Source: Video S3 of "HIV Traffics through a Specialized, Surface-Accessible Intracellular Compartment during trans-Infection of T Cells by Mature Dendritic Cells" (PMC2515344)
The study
The authors use fluorescence microscopy to follow HIV particles in human dendritic cells, which can bind HIV and pass it to CD4 T cells without being infected themselves (trans-infection). They ask where the virus is held and from where it reaches T cells.

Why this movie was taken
For comparison with cells loaded with virus at 37°C. Here LPS-matured, monocyte-derived dendritic cells were exposed to 20× concentrated HIV for 2 h at 4°C, washed, plated with Jurkat LTR-GFP T cells and imaged before the virus was internalized. GFP-Vpr labels the virus core (green spots); the T cells are marked by low GFP expression (diffuse green). Some frames merge transmitted light and fluorescence, others show GFP only. White arrows were added by the authors. Other movies in the series were taken every 2 min; the printed clock (t) has no unit but appears to be minutes. No scale bar is given.

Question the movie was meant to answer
When virus is loaded in the cold, where are the particles on the dendritic cell, and what happens to them during contact with a T cell?

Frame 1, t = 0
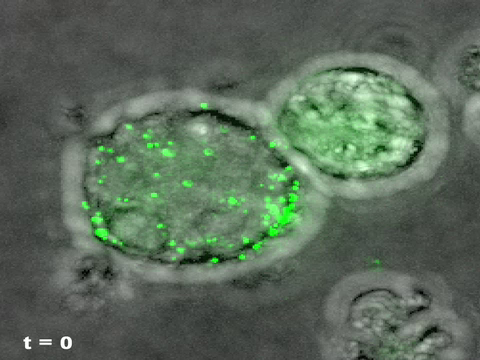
A mature dendritic cell, the larger cell, is touching a Jurkat T cell, recognisable by its diffuse, low GFP. In other work, LPS-matured dendritic cells bind HIV mainly through the lectin Siglec-1, which recognises gangliosides in the viral membrane and works at 4°C too (PMC3525531). Such cells, kept warm with virus, gather it into a deep compartment, and T-cell contact draws that virus to the junction, the infectious synapse (PMC3185725). Cold loading permits binding but blocks endocytosis and membrane trafficking, so this cell should begin with its virus still outside. The experiment asks whether such surface-held particles can also move to the contact and reach the T cell.

At t = 0 the dendritic cell carries many separate GFP-Vpr puncta, each a virion or small clump, strung along its margin rather than pooled in one central body. Puncta over the cell body probably sit on its upper or lower membrane, though a single view cannot exclude some early uptake. The load is already uneven: the densest patch lies on the flank beside the junction, with only a few particles at the contact itself. That patch could be early recruitment or simply where virus bound or clustered before the T cell arrived. The T cell shows no clear bright puncta, so there is no evidence of transfer yet.

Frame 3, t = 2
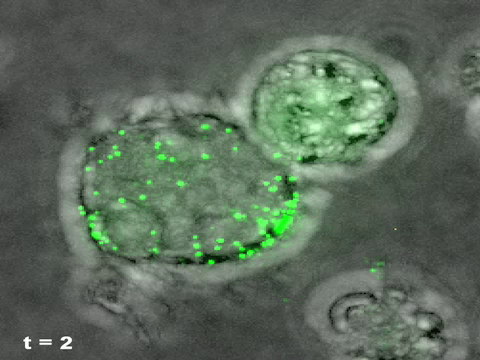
The T cell is crawling or being pulled along the dendritic cell and pressing in more closely: it has shifted along the margin away from the dense virus patch, and the dendritic cell's edge now looks flattened or slightly indented beneath it. This probably reflects T-cell actin motility and adhesion, for example LFA-1 binding ICAM-1, though neither is labelled.

The virus has not followed the moving contact. The main GFP-Vpr patch stays on the flank, perhaps a little more compact, so the contact has moved away from it; this weakens the idea that the patch was early recruitment. Elsewhere many puncta keep roughly their arrangement along the margin, as expected if attachment factors or the cortex restrain them, and no central pool forms.

One bright punctum and a fainter neighbour stay at the junction, now against or overlapping the T cell's edge. They could be on either membrane, so transfer is not shown. A small faint punctum has also appeared near the T cell's far side, where none could be made out at t = 0 or 1; it may have come into focus as the T cell shifted, or arrived from elsewhere.

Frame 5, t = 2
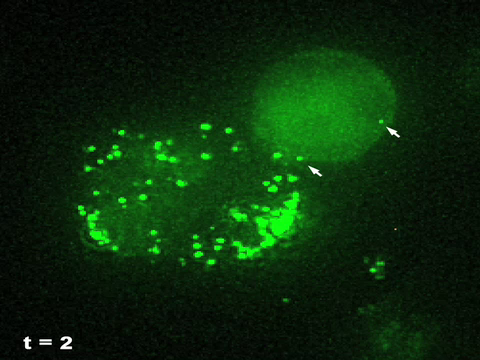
No time has passed; viewing GFP alone at the same moment shows more clearly that virus is associated with the T cell. The authors' arrows mark two small GFP-Vpr puncta on it: one at its lower edge beside the junction, the faint neighbour already followed there since t = 0, the other the faint one near its far side.

The near particle fits surface-held virus being handed over, though it could still be tethered to the dendritic cell. The far one could have crossed earlier and been swept back by cortical flow, or been picked up from the medium, since a few puncta lie away from this pair. Either could be bound, endocytosed or fused, because Vpr stays with the core.

The T cell's even GFP is its low reporter expression, not evidence of infection, which would take hours to raise it. Most virus remains on the dendritic cell, and the flank patch proves broader than the merge suggested, so any transfer involves very few particles.

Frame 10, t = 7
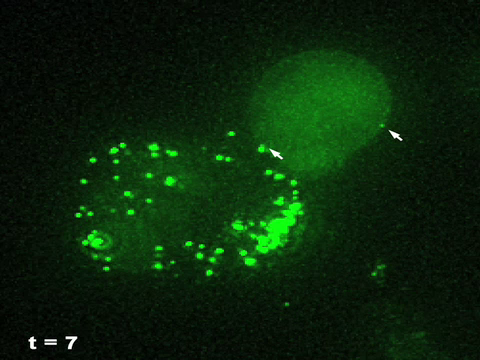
The T cell is now remodelling its contact, probably by actin-driven protrusion: its rounded body becomes pear-shaped as a lobe pushes onto the dendritic-cell margin toward the dense virus patch. Contact is thus approaching the virus, partly reversing the T cell's earlier shift away, while the patch stays on its flank.

The near GFP-Vpr particle is mobile. It first tracks the T cell's lower edge, lies over the T-cell body at t = 5, then is marked back at the junction by t = 6. That path supports attachment to the T cell, perhaps carried by cortical flow, but it ends beside a brighter particle already there, so its identity and final membrane are uncertain. The far particle stays at the T cell's far side throughout the shape change, strengthening the case that it is T-cell-bound.

Other puncta on the dendritic cell shuffle locally, without forming a central pool or streaming to the contact. No additional clear transfer appears.

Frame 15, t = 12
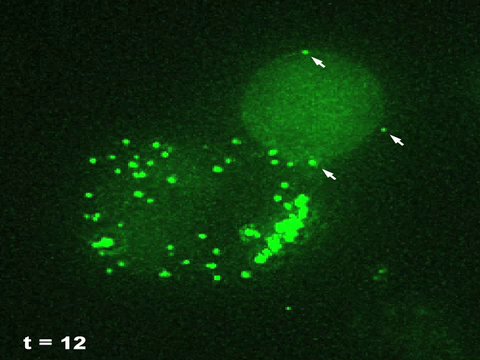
The T cell now carries off a virion: a small GFP-Vpr particle separates from the brighter one at the junction at t = 8 and travels along the T cell's edge to its opposite pole by t = 12. This settles the earlier doubt about its membrane: it is T-cell-associated. The far-side particle hardly moves meanwhile, so rotation of the whole cell is unlikely; local cortical actin flow dragging virus bound to CD4 or another receptor is more probable, though early uptake is possible.

A third particle moves from the tip of the chain leading to the flank patch onto the T cell's lobe. As the lobe thins and withdraws and the T cell rounds up, the particle shifts with it, suggesting capture by the T cell, although a tether to the dendritic cell remains possible.

The flank patch narrows into a tighter band but stays put. Transfer therefore looks particle by particle, from surface-bound virus that the T cell touches, without bulk recruitment to the contact.

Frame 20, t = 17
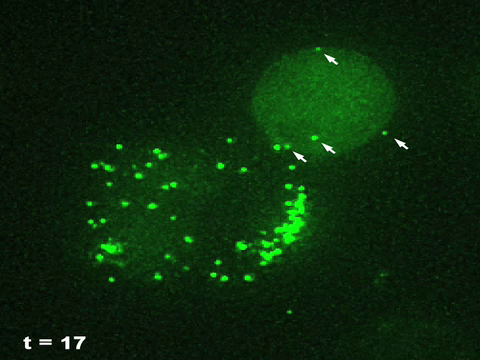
The T cell appears to keep the third virion it touched. This GFP-Vpr particle moves from the withdrawing lobe to well inside the T cell's outline by t = 15 and stays there through t = 17, even though the T cell has edged slightly away from the dendritic cell. That makes the dendritic-cell tether I left open less likely. Cortical flow across the T cell's upper or lower surface could explain the move, as could endocytosis, and a single view cannot separate them.

A fourth, fainter particle, first marked between the cells at t = 14, shifts onto the T cell's lower edge by t = 17, beside a brighter one. It is probably another handover, but its membrane is uncertain.

The two earlier particles remain on the T cell's margin. The top one slides a little farther along until about t = 13, then drifts back, so any flow carrying it is not steady in one direction; the far-side one dims at t = 14 and returns, probably through focus. The flank patch lies as a crescent along the dendritic-cell edge and loosens at its lower end, still without streaming to the contact. Its apparent thinning now owes much to photobleaching, because the T cell's diffuse GFP fades over the same minutes, so it need not mean lost virus. Transfer therefore continues to look piecemeal.

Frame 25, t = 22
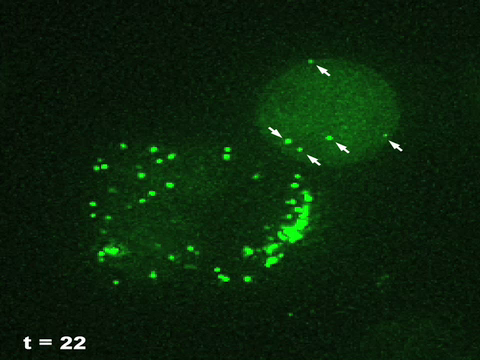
The T cell now appears to take over the brighter virion that had lingered at the junction, making five marked GFP-Vpr particles associated with it. This particle sits on the T cell's edge through t = 18, then lies inside its outline from t = 20 onward. The T cell also leans back slightly toward the dendritic cell, so some overlap is expected, but the particle moves farther inward than that shift explains. The fourth particle also stays with the T cell, strengthening the case for its handover.

The lower particles drift one way around the T cell while the top one drifts the other, so slight rolling of the T cell may now add to cortical flow; endocytosis remains possible. The far-edge virion fades at t = 18–20 and returns, probably through focus, so it is not lost.

The flank crescent stays on the dendritic cell, loosening mainly at its lower end, and its upper tip does not feed a stream to the contact. Transfer still looks like individual capture of surface-held virus.

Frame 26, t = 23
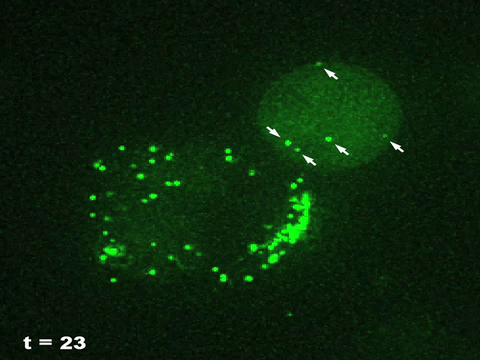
The five GFP-Vpr particles stay with the T cell as it settles slightly toward the dendritic cell, and no new handover is visible. Its lower border advances, but the four lower particles barely move, so they now lie a little farther inside its outline. That extra depth comes from the border moving, and is not new evidence of endocytosis.

The top virion makes the clearest move, sliding a short way along the T cell's margin. Because the others nearly hold position, local cortical flow explains this step better than rolling of the whole cell, though one interval cannot exclude slight rotation.

On the dendritic cell, particles in the flank crescent rearrange among neighbours, and scattered puncta jitter locally, consistent with virus held by attachment factors on a moving membrane. The two puncta above the crescent's tip are now closer to the T cell mainly because the T cell approached. They remain outside it, so proximity alone has not yet produced capture.

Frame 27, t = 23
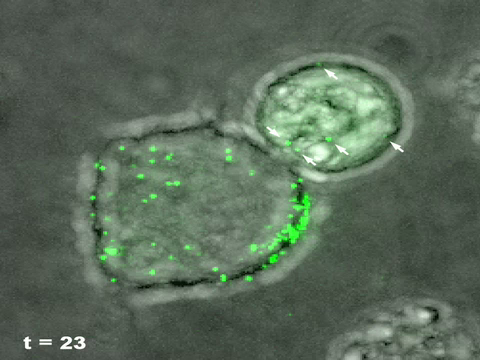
No time has passed, but the cell borders are visible again and show the outcome: the dendritic cell still holds most of its virus at or near its surface, while the T cell carries five marked particles. The top and far-side virions lie on the T cell's margin, as expected if they are membrane-bound. The other three lie inside its outline, clear of the dendritic cell's visible edge, which supports transfer. They could be on the T cell's upper or lower surface or endocytosed.

The flank crescent follows the dendritic cell's margin just outside the junction, with its lower part spreading inward, perhaps over sloping membrane or through some early uptake. The two puncta above its tip sit on that same margin, where the T cell meets it, so they are still dendritic-cell virus within reach of capture. With no central pool and a contact that is not loaded with virus, surface-bound particles seem to pass singly, without the bulk recruitment described for warm-loaded cells.

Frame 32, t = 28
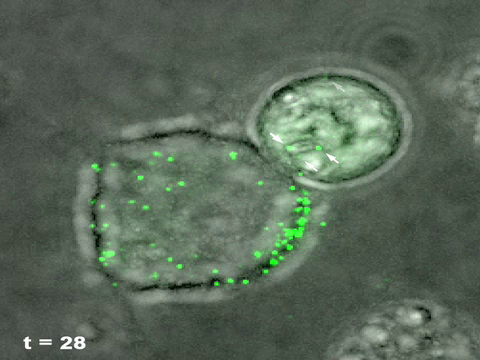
The T cell settles further onto the dendritic cell and keeps its captured virus, though fewer virions stay visible. Two GFP-Vpr particles near the junction remain clear, and the inner one slides toward its neighbour, again suggesting cortical flow or movement inside the T cell. The far-side virion is marked until t = 25 but is no longer distinct after t = 23. The top one fades abruptly between t = 26 and 27, and the lowest weakens by t = 27–28 without vanishing. GFP is slowly bleaching in both cells, but an abrupt fade fits leaving the focal plane better, as some virions did earlier; detachment is possible, and dimming alone does not show fusion.

The advancing T cell may be meeting its next virion: by t = 28 a punctum from above the crescent's tip lies at its lower border. It is unmarked and could still be on dendritic-cell membrane.

The flank crescent separates into more distinct puncta, partly because bleaching lets crowded particles be told apart, and from t = 26 one moves just beyond the dendritic cell's dark edge, perhaps on a thin membrane veil or coming loose. Most virus stays where it was, so there is still no bulk recruitment to the contact.

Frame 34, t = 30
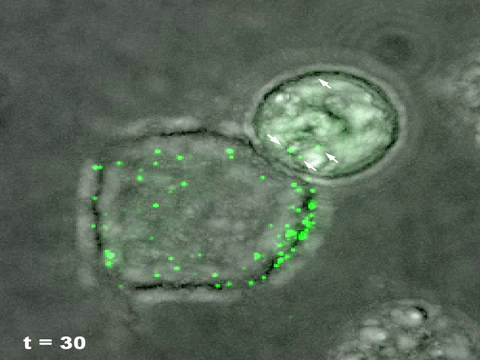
The T cell keeps its captured virions and gains no clear new one. The lowest GFP-Vpr particle returns at t = 29 and is distinct by t = 30, so its earlier dimming was probably focus, not detachment or bleaching. The inner particle now dims in turn. The top virion is marked firmly again, but I cannot clearly resolve it.

The T cell eases back slightly, and the punctum at its lower border does not follow. By t = 30 a faint punctum, probably the same one, lies just outside the T cell's edge. That weakens my suggestion of another capture and shows that close apposition is not enough.

The dendritic cell's flank bulges outward, carrying the virus crescent with its margin. The outlying particle rejoins the crescent, which favours a tether to a thin veil or protrusion over virus coming loose. Virus thus moves with the dendritic cell's surface, still without streaming to the junction or pooling centrally.

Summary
The mature dendritic cell holds cold-loaded HIV as scattered virions, mostly along its margin, with a dense patch on the flank beside the T-cell contact (t = 0). The T cell moves along this margin, and by t = 2 one GFP-Vpr particle marks its junctional edge and another its far side. It pushes a lobe toward the patch by t = 7. One particle leaves the junction and reaches the T cell's opposite pole at t = 8–12, probably by cortical actin flow. Another follows the withdrawing lobe and lies inside the T cell's outline by t = 15–17. A fourth and fifth become associated with the T cell at t = 17–22, giving five marked particles at t = 23. After that the T cell gains no clear new virion, and some fade, probably through focus on top of steady photobleaching: the T cell's diffuse GFP roughly halves between t = 2 and 23. The dendritic cell's patch narrows into a band by t = 12 and lies as a crescent by t = 17. Its later thinning and its separation into puncta by t = 30 are partly bleaching, and it never streams to the contact or pools centrally.

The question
The movie answers partly. Cold-loaded virus lies mainly at or near the dendritic-cell surface (merged frames t = 0, 23 and 30), although one focal view cannot exclude some uptake. During contact, few particles become T-cell-associated: t = 8–12 shows the clearest movement, while t = 15–22 supports further handovers. Most virus stays behind, so surface-held virus can apparently pass singly without bulk recruitment. The study's warm-loaded movie (Video S1) looks different: its virus forms one compact body, which shifts to the T-cell contact within the first 10 min and stays close to it. The far-side particle was there by t = 2, and its origin is unknown. The movie does not show fusion or infection, or whether T-cell particles are bound or endocytosed. It follows one pair, so it cannot say how often such transfer occurs.

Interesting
1. A T-cell-associated virion travels to the pole opposite the contact at t = 8–12, covering roughly two-thirds of the cell's width. Cortical flow might carry receptor-bound virus away from its entry site. I am confident of the movement, less so of the cause. Label T-cell actin and CD4, inhibit actin or myosin, and strip surface virus with protease to test for uptake.

2. Proximity is not enough for capture: a punctum touching the T cell's lower border at t = 28 stays behind by t = 30. Tether strength or local receptor access may decide which virions cross. Confidence is low, from one event without depth. Use fast 3D imaging with both membranes labelled, and block CD4 or dendritic-cell attachment factors.

3. The flank patch persists while its shape changes. It may mark a receptor-rich or folded membrane domain; in other LPS-matured dendritic cells, the HIV receptor Siglec-1 is polarised and its immobile molecules lie mostly near cell edges (PMC10065798). I am confident that it persists and narrows early, but not that it later thins, because bleaching and focus contribute. Label membrane, actin and Siglec-1, correct for bleaching, and compare dendritic cells without T cells.

